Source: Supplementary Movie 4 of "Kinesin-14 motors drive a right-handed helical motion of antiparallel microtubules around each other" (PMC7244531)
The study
The authors use purified components, without cells, to examine the three-dimensional motion of microtubules cross-linked by Drosophila kinesin-14 (Ncd), a minus-end directed motor. Its motor domain walks on one microtubule and its tail binds another.

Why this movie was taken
It is an added test of the forces motors exert in overlaps. Short rhodamine-labelled template microtubules (red) are fixed to a flat glass coverslip by antibodies. A long, taxol-stabilised Atto647n-labelled transport microtubule (blue) is linked to them by full-length GFP-Ncd (4 nM; GFP is not among the colours described). The event was chosen because the leading end of the transport microtubule lies parallel to one template and its trailing end antiparallel to another. Red and blue together appear magenta. Single two-colour epifluorescence view, with ATP as fuel. The printed clock runs from 00:00 to 33:58, apparently min:s. The scale bar is unlabelled; it is 10 µm in the matching figure.

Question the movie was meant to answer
Does motor activity in the overlaps change the position or shape of the long transport microtubule, and if so, where and how?

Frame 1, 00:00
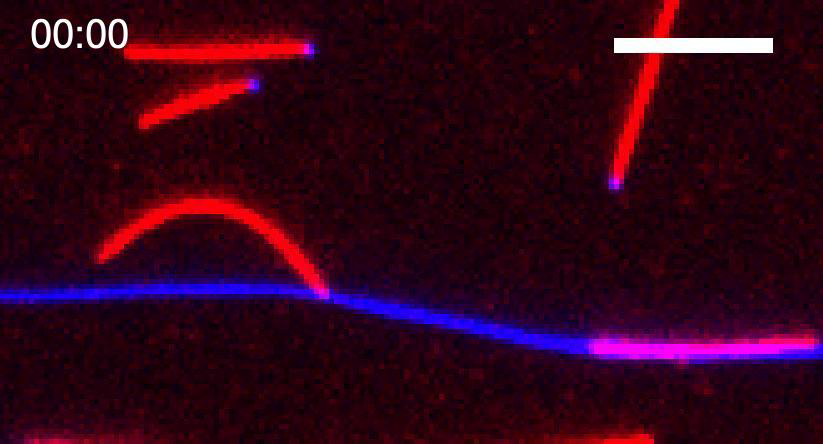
This is a two-filament sliding assay built from purified parts. Ncd walks toward the minus end of one microtubule while its tail holds another, as kinesin-14 does when it cross-links spindle microtubules. In antiparallel overlaps, motors bound in either orientation push the filaments the same way, so they slide. In parallel overlaps, oppositely oriented motors work against each other, and earlier work suggests they mostly hold the pair in place. The templates are anchored to glass, so only the transport microtubule can move or bend. Because it engages templates of both polarities, the experiment asks whether a holding overlap can resist a sliding one. If so, the free stretch between them should be compressed or pulled taut, depending on the sliding direction.

At the start, the transport microtubule spans the field and probably continues beyond it. It lies along one template for about 14 µm, assuming a 10 µm scale bar, and meets the arched template only near that template's tip. Between them, some 17 µm without a visible template bends gently, with no sign of buckling. One still cannot show sliding or which overlap is antiparallel. Transport-channel signal at several template tips may mark polarity, but that is a guess.

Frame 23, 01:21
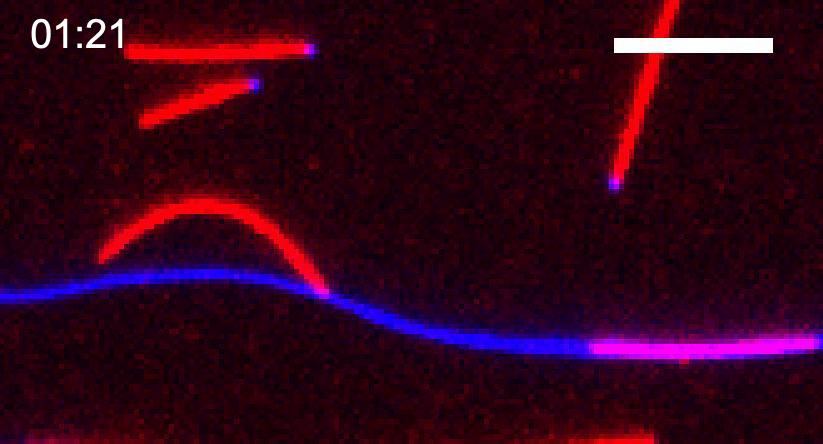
The transport microtubule is now bending as if weakly compressed, which suggests that motors are feeding filament toward a point that resists it. Within about 40 s the free stretch sags and leaves the long overlap in line with that template. A bulge then rises on the far side of the arched template's tip and broadens, while the crossing there stays put. Ncd probably pins the filament at this tip, so that bending on one side tilts it and lifts the other. Sliding out of the long overlap would explain this order, but neither filament end is visible, so direction and polarity remain unproven.

The added length is small, perhaps 0.2 µm on each side. Ncd aligning the filament with the templates could therefore also contribute: in the long overlap, the filament's slightly offset far part now lies directly on its template, as if cross-linking had become closer. The bends persist and grow, which argues against simple thermal flicker.

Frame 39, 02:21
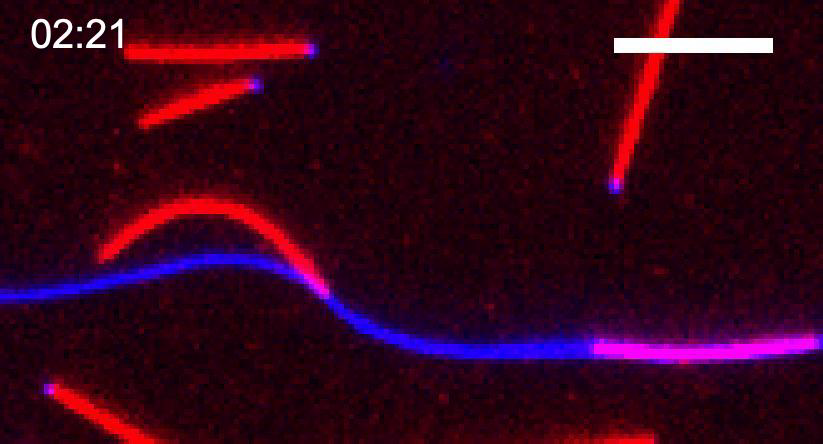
The transport microtubule is being bent further, and it is now aligning with the end of the arched template, where Ncd is probably cross-linking more of it. The free stretch sags deeper and steepens toward the tip, while the bulge on the far side rises and its crest shifts toward the tip. By the end of the interval the filament leaves the tip nearly along the template, and the overlap has grown from almost a point to roughly 2 µm, mostly in the last 20-30 s. Its outer end stays at the tip.

Both stretches gained roughly 0.4 µm of visible contour, which strengthens the case for motors feeding filament in, although the source is unproven without a visible filament end or mark. Bending probably tilted the filament toward the template, letting new cross-links zip the two together; zippering could in turn pull up the bulge. Some of the apparent overlap may be filaments lying closer than the microscope can separate. The long overlap keeps its position and shape.

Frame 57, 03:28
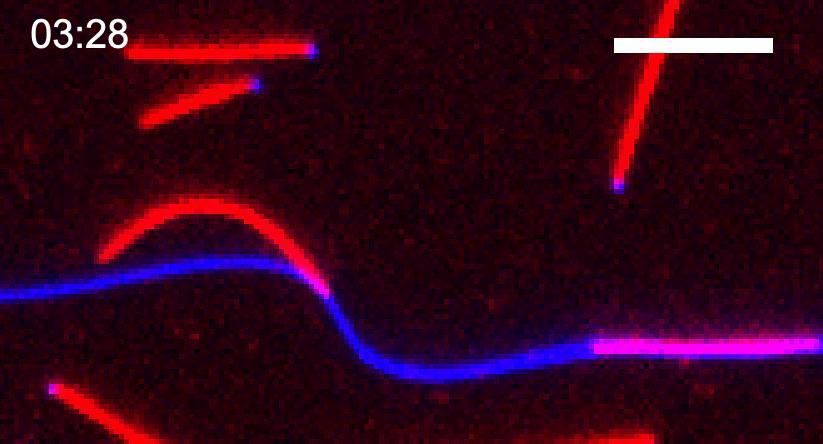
Motors are now loading compression mainly into the stretch between the two overlaps. The transport microtubule dips steadily below the line of the long overlap, gaining about 1.5 µm of contour in 67 s (roughly 20 nm/s), while both boundaries of that stretch stay put. Beyond the arched template it gains almost nothing; its bulge flattens slightly. Such unequal gain is what a sliding overlap pushing against a holding one predicts. Probably Ncd slides the filament out of the long, antiparallel overlap, while the short, parallel one resists. The mirror assignment remains possible, since neither filament end is visible.

The trough rises ever more steeply to the arched tip, with a marked step in the last 10 s, leaving the filament steeper than the template. The short overlap neither visibly peels nor lengthens, so its cross-links are probably bearing both bending and compressive load. The long overlap straightens by a few tenths of a micrometre, perhaps because its template is not anchored everywhere and yields to the bent filament.

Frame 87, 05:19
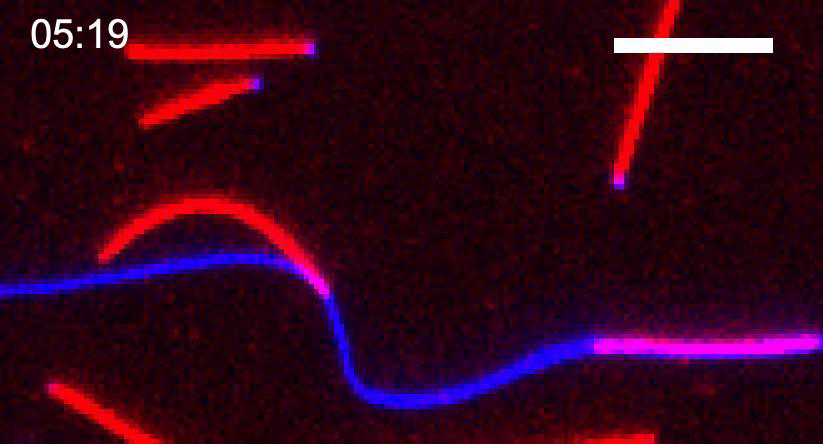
Compression between the two overlaps keeps building, and the transport microtubule has gone from sagging to a deep, asymmetric buckle. The trough drops by about 1.7 µm and shifts toward the arched template, while both ends of the free stretch stay put. The free stretch gains roughly 2.7 µm of contour in 111 s, about 24 nm/s, so motors seem to keep feeding filament in without obvious stalling.

The short overlap still holds. Filament now leaves its tip steeply and turns within a few micrometres, so strain is concentrated there. Cross-links probably clamp the filament along each template, which would explain the S-shape. Published Ncd teams slide antiparallel microtubules with sub-piconewton forces and buckled 8-10 µm segments at about 0.7-1.1 pN (PMC5992172). A stretch of 20 µm should buckle under less, so modest motor teams could suffice. The part toward the long template gives about 1.5 times the transport signal of the rest, and that brighter part still reaches about 15 µm from the long template's tip as the stretch lengthens. A second transport-channel filament, fixed relative to that template, may therefore be bundled there and stiffen it.

Beyond the arched template the filament shifts only by a few tenths of a micrometre, so little passes through. This fits sliding against a holding overlap, although no filament end is visible to show it directly.

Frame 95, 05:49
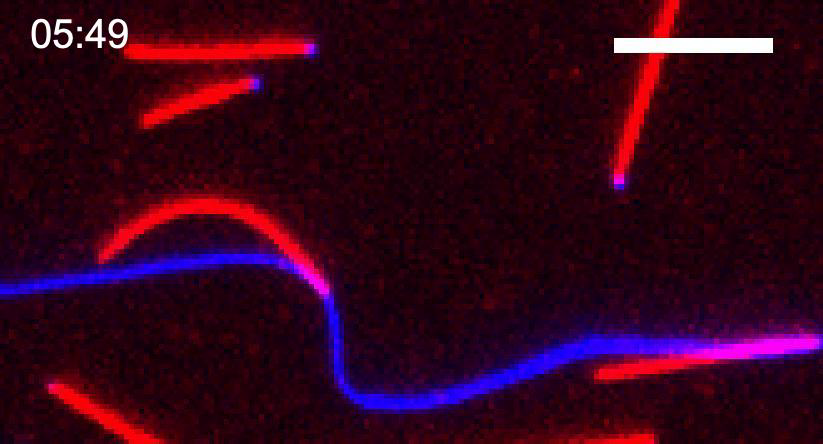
Motors keep compressing the stretch between the two overlaps, which gains another 0.6-0.7 µm of contour in 30 s, again a little over 20 nm/s. The trough deepens little but shifts about 0.6 µm toward the arched template, mostly in the last few seconds, so the bend beside the short overlap tightens and the buckle has not relaxed.

The outer 7 µm of the long template now appears separated from the transport microtubule, with its tip about 1.8 µm away. This is weak evidence for detachment, because the transport microtubule beside it barely moves and the template image, refreshed only every 26 s, appears to be shown about 20 s ahead of the transport image. The displaced template probably belongs to a moment when the still cross-linked pair had bent together. Either way, an end that can move this far is not anchored to the glass, which supports the earlier guess. Reaction force from the sliding motors, or torque from the buckle, could swing such an end.

The short overlap and the filament beyond it barely change, so Ncd evidently still holds there.

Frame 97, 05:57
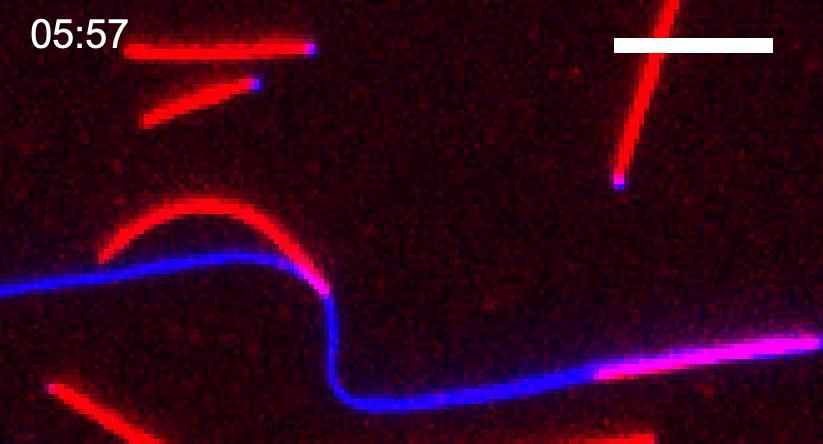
The transport microtubule is relieving part of its bend by swinging its cross-linked end into line with the buckle. Between 05:53 and 05:57, it drops more than 1 µm within a single frame, about 1.7 µm beside the long template's tip, and comes to lie along the whole visible template, so it now leaves the overlap almost straight. The contour of the free stretch hardly changes, so this is mainly bending energy being redistributed rather than a burst of sliding.

The filament lands exactly on the position where the template was already drawn. Because template images are shown about 20 s early, the pair most likely swung together, still joined by Ncd, rather than unzipping and zipping again. The abruptness suggests that the template's outer part had a last attachment to the glass that let go, but that is a guess.

The remaining bend is concentrated near the arched template, where the trough shifts closer and the filament descends almost perpendicular to the far overlap. The short overlap still holds, so compression has not escaped past it.

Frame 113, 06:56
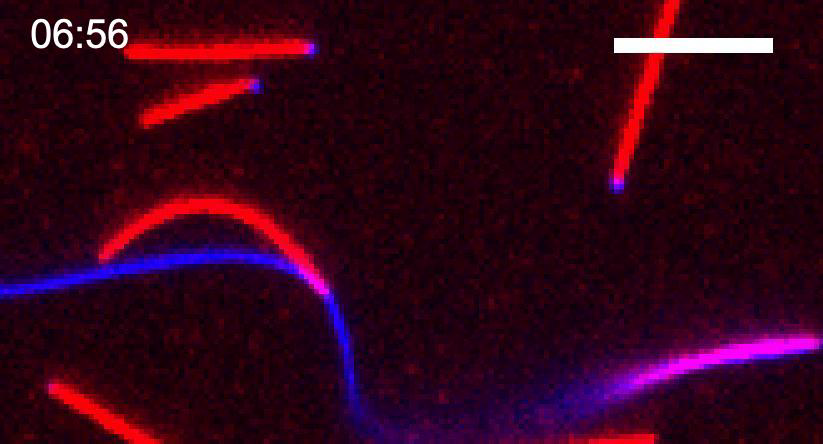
The buckle is now escaping the plane of the glass: the transport microtubule's trough fades and blurs from about 06:38, and by 06:56 the blur reaches the long template's tip. The filament stays sharp near the arched template, so defocus explains this better than bleaching or breakage. Since glass blocks one side, the loop is probably arching up into solution.

Before that, between 06:08 and 06:15, the tight bend opens into a broad trough nearly 2 µm deeper. A transient surface attachment may have let go, but that is a guess. The outer part of the long template curves and blurs with the filament, so it is probably unanchored and being levered up by its Ncd links, which still hold the pair together.

The short overlap and the filament beyond it barely change, so that site still holds. Further contour gain cannot be measured, because the trough leaves both field and focus.

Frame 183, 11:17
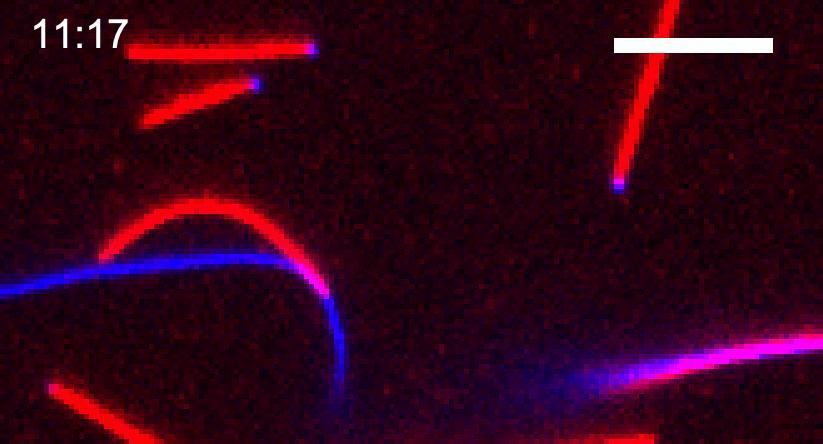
The buckle now stands as a large loop off the glass, and the transport microtubule is still being pushed into it. The loop itself has gone from view, but from about 06:50 a step down in transport signal enters at the long template's anchored end and travels some 6 µm along it toward the loop, roughly 20 nm/s. It is probably the trailing end of a second transport-channel filament carried along with this one, so it reports that sliding continues while the loop's contour is hidden.

The filament below the arched template fades into blur about 6-7 µm from the tip. Surface templates stay sharp, so this is not focus drift. In the last 45 s or so that stretch also curls back under the arched template, past perpendicular, as a loop taking on more filament could do.

At the long overlap, the template's outer part straightens and swings about 1 µm with the filament. Its focused length shrinks until about 09:51, then partly recovers, as expected if the unanchored end pivots on its Ncd links as the loop moves. From about 10:30 further rhodamine signal appears beyond its anchored end, perhaps another microtubule arriving.

The short overlap keeps its place and length despite the sharper turn. The filament beyond it shifts only by a few tenths of a micrometre, so the holding site still blocks passage.

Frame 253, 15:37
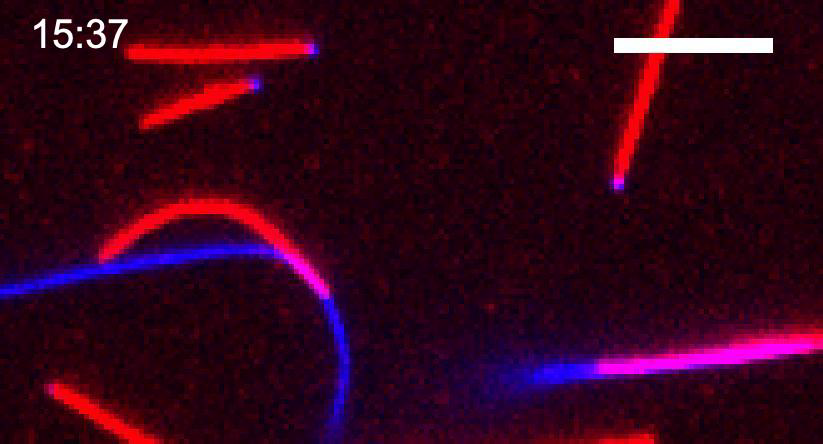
Sliding becomes directly visible in the long overlap: a second rhodamine-labelled microtubule has slid onto the long template, and its leading tip advances about 5 µm along it toward the loop, at roughly 21 nm/s. The template's own two ends keep their places along the line. The newcomer is probably gripped by Ncd and moved by the same motors as the transport microtubule, so filament is very likely still being fed into the loop.

The loop meanwhile appears to lie flatter, so it levers less on its ends, although it has not gone. Below the arched template, the transport microtubule now stays visible for about 9 µm before leaving the field, rather than 6-7 µm. At the other end, several micrometres beyond the long template emerge from blur. From about 12:01 the template's free part swings steadily by nearly 2 µm, straightens and sharpens together with the filament, so it is probably settling back toward the glass on its Ncd links. A bigger loop bends more gently and pushes back less, but reorientation may also contribute.

The short overlap gains roughly 1 µm along the arched template, mostly after 14:52, while the filament beyond it lifts toward that template. Ncd is probably zipping the pair together. A little filament may also be slipping through, but the small lift does not require it, and the tip still holds the bend.

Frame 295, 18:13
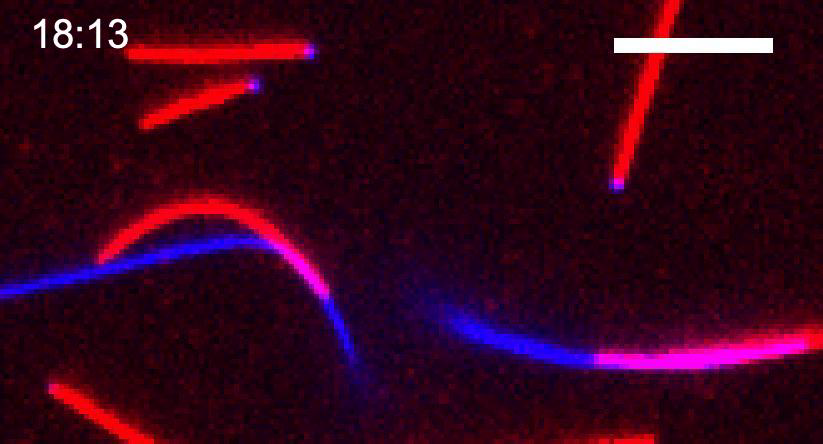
The loop of stored transport microtubule has swung over, and both its arms now leave their overlaps in new directions. Mostly between 16:03 and 16:55, the arm below the arched template uncurls and points toward the long overlap. The arm from the long template swings to the opposite side and comes into focus for some 10-12 µm. Because the first arm again blurs within about 7 µm, this is more a three-dimensional reorientation than the overall flattening I suggested at 15:37.

Even joining the visible ends by the shortest route needs roughly 25 µm of filament across a 17-18 µm gap, so considerable extra contour has been fed in. The motors have not stopped: the second rhodamine microtubule moves another 3 µm or so along the long template, still about 20 nm/s. The arms do not point smoothly into one another, so the hidden part probably coils above the glass. Bending relaxation could drive this; motor torque is possible but untested here.

The long template's free part curves with the filament, so Ncd still couples them. At the short overlap, the filament beyond lifts about 0.5 µm late on, perhaps from further zippering or slight slip, while the tip holds.

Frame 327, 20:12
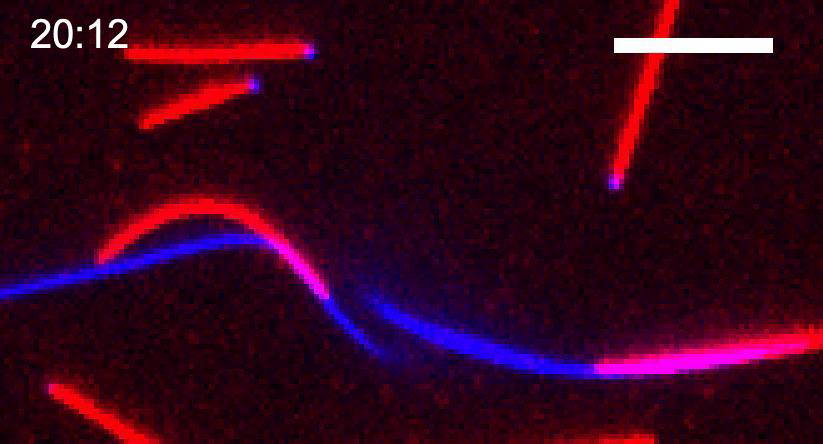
The stored transport microtubule now seems to form a curl above the glass, with its two arms running side by side before they rise out of focus. From about 19:31, the arm from the long template sharpens over some 14-15 µm, while the arm at the arched template swings toward it and leaves less steeply. Their ends now overshoot each other, about 3-4 µm apart. Because both arms run in nearly the same direction along the filament, the hidden part must turn back on itself, probably through a full loop, which supports the coil I proposed at 18:13.

The visible arms alone total about 20 µm across the 17 µm gap, so the excess is real. Its source is now visible too: a transport-channel end enters at the long template's anchored end and moves some 2.3 µm along it, about 20 nm/s. This is probably the trailing end of the buckled microtubule itself, driven toward the loop as Ncd slides it along the template. The second rhodamine microtubule keeps pace. The arm's brief fading at 18:32 was probably loop wobble.

The long template's free part straightens with the filament, mostly by 18:54, so Ncd still couples them. The short overlap holds its place and length.

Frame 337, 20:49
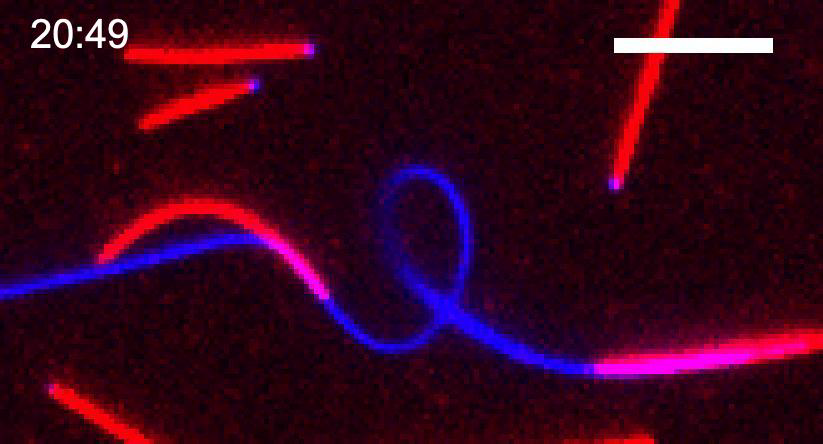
The stored transport microtubule comes back into focus as one continuous filament making a full turn, which confirms the coil inferred earlier. Between 20:12 and 20:23 the hidden part drops into focus near the glass, rather than growing that fast. The loop is about 5-6 µm wide and smooth, so the lattice has bent without an obvious kink or break. The arm at the long template gives about 1.5 times the signal of the loop, so a second transport-channel filament probably runs beside it there.

Contour can be measured again: roughly 42 µm of filament now spans the 17 µm gap. That is about 24-25 µm of excess, or 20 nm/s averaged since the start, close to the early rate. So Ncd kept feeding filament from the long overlap while the loop was hidden, and the trailing end still advances along the long template. The short overlap still holds.

Feeding a clamped filament into a fixed gap can form such a loop. Motor torque could bias its handedness, but this view cannot show which strand lies on top. From about 20:38 the limb leading to the long template lifts out of focus again, while the opposite limb stays sharp, so the loop is still tilting in solution.

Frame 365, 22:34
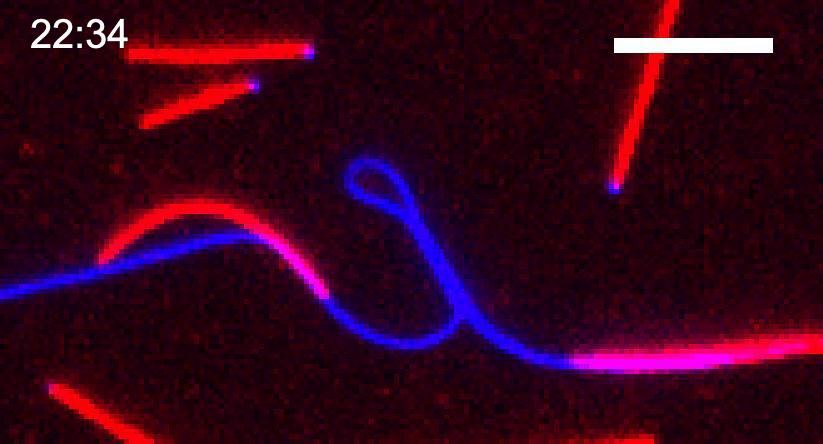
The transport microtubule's loop has collapsed into a hairpin: its two limbs now lie together along a roughly 7 µm stem, capped by a small loop about 3 µm across. The broad loop tilts away from about 21:08, blurring on one side, and appears as a single line at 21:42. It then reopens only at its far end by 22:15, so the narrowing is more than an edge-on view.

Bending stiffness alone would open such a tight turn, so something must hold the limbs together. Ncd could cross-link them, since they run antiparallel in the stem. Twist could also wind them around each other, as torque from motors in the sliding overlap might do. The limbs are unresolved, so neither their twist nor handedness is visible.

Feeding continues meanwhile. Contour between the arched tip and the long template's tip rises from about 42 to 44-46 µm, while the trailing end moves on along the template. Filament length from the arched tip to that end stays near 52 µm, so the microtubule slides at one overlap and is held at the other. The second rhodamine microtubule's tip emerges past the long template's fixed tip and lies about 1.5 µm beyond it by 22:34, still travelling with the transport microtubule. The short overlap still holds.

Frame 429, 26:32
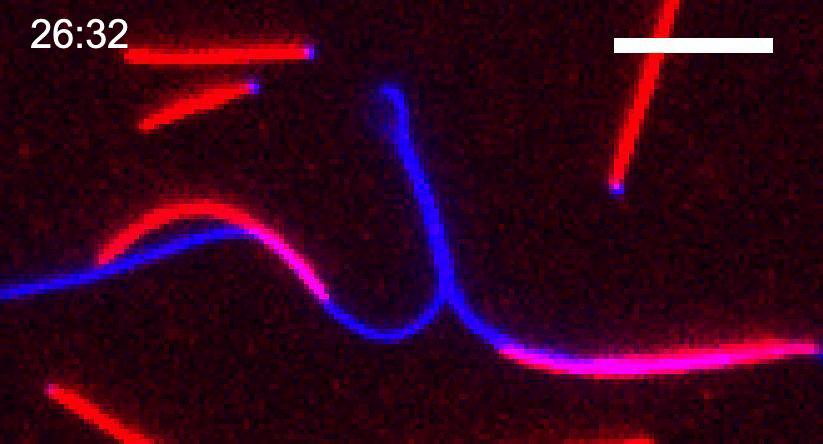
Motors keep feeding filament, and the hairpin stores it. The transport microtubule's trailing end moves nearly 5 µm along the long template, about 20 nm/s, and contour between the two template tips rises from 44-46 to about 48-50 µm. The long template itself stays put. The rhodamine tip advancing about 4.5 µm toward the hairpin belongs to the second rhodamine microtubule, whose trailing end comes into view at about 24:45; it is therefore some 17 µm long. It keeps the transport microtubule's pace, as expected if Ncd locks the two side by side, probably parallel, while motors on the anchored template slide both.

The hairpin lengthens from a 7 µm stem to about 11 µm, while its end loop shrinks from about 3 to 2 µm when seen flat at 25:51. Newly fed filament accounts for most of this growth and the shrinking loop for much of the rest. The limbs must still be held together, by cross-links or winding; their handedness remains unresolved.

The loop's changing outline is mostly tilt. The short overlap holds as before, so incoming filament still collects in the hairpin.

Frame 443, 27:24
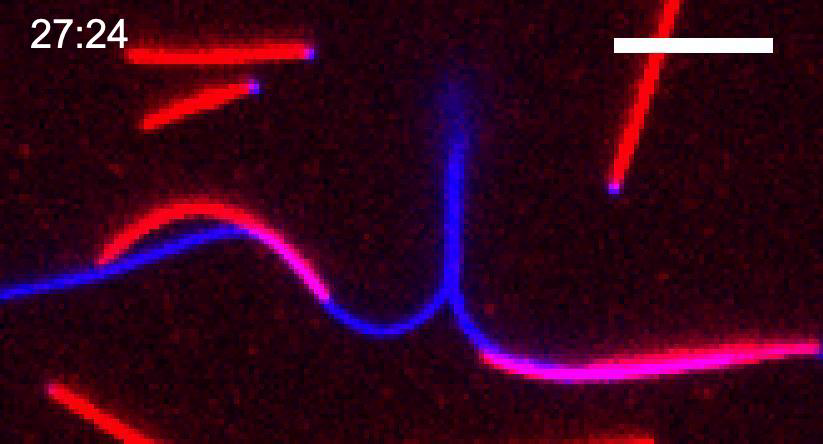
Sliding continues at the same pace even though the other side still holds, so the load in the hairpin is not stalling the motors. The second rhodamine microtubule's tip moves about 1.1 µm toward the hairpin in 52 s, again roughly 20 nm/s, and the transport microtubule's trailing end advances by about as much along the fixed long template. Beyond that template, the rhodamine microtubule bends sharply with the transport microtubule, so Ncd probably couples them closely. The fork where the two limbs meet barely moves, and the limb between fork and rhodamine tip shortens by nearly 1 µm, so about that length has probably passed into the hairpin.

The hairpin stays closed and pivots about its fork by some 15-20°, toward the long template's side, with a marked step after 27:16. Its last 3-4 µm then blur, so the outer end is lifting off the glass. This is mostly reorientation: its base and the short overlap remain in place, and the true stem length can no longer be measured. Cross-linking and winding of the limbs remain indistinguishable.

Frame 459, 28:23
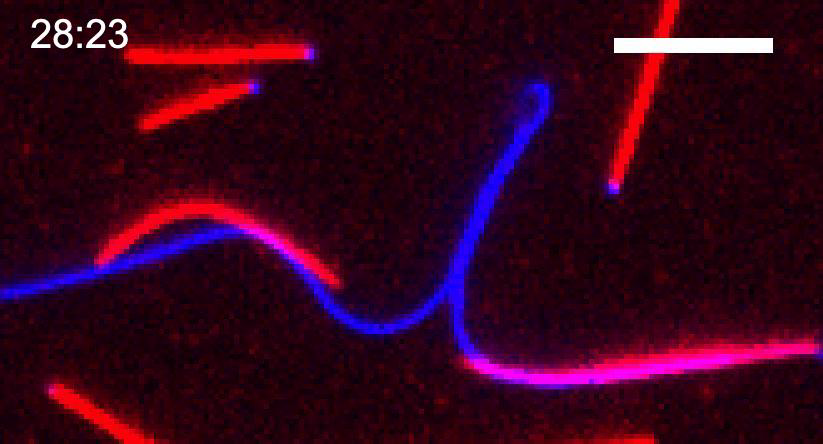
The hairpin is swinging toward the long template's side while motors keep supplying filament at an unchanged rate. The second rhodamine microtubule's tip advances roughly 1.2 µm, again about 20 nm/s, with the transport microtubule's trailing end following along the long template. The hairpin turns another 25-30° and its outer end settles into focus, so its true length, about 13 µm, can be read again; it is longer than at 26:32. Its end loop goes from a ring to a narrow slit, as tilt, tightening or rotation of a wound stem would each produce.

The arched template's last 2-3 µm now appear apart from the transport microtubule, with the tip about 1 µm away. The filament itself has not shifted, and template images are shown about 20 s ahead of it, so this is not good evidence that Ncd links have broken. It more likely shows where the template tip lies slightly later, and that this end can flex because it is not firmly fixed to the glass. The overlap still holds: filament beyond it does not move.

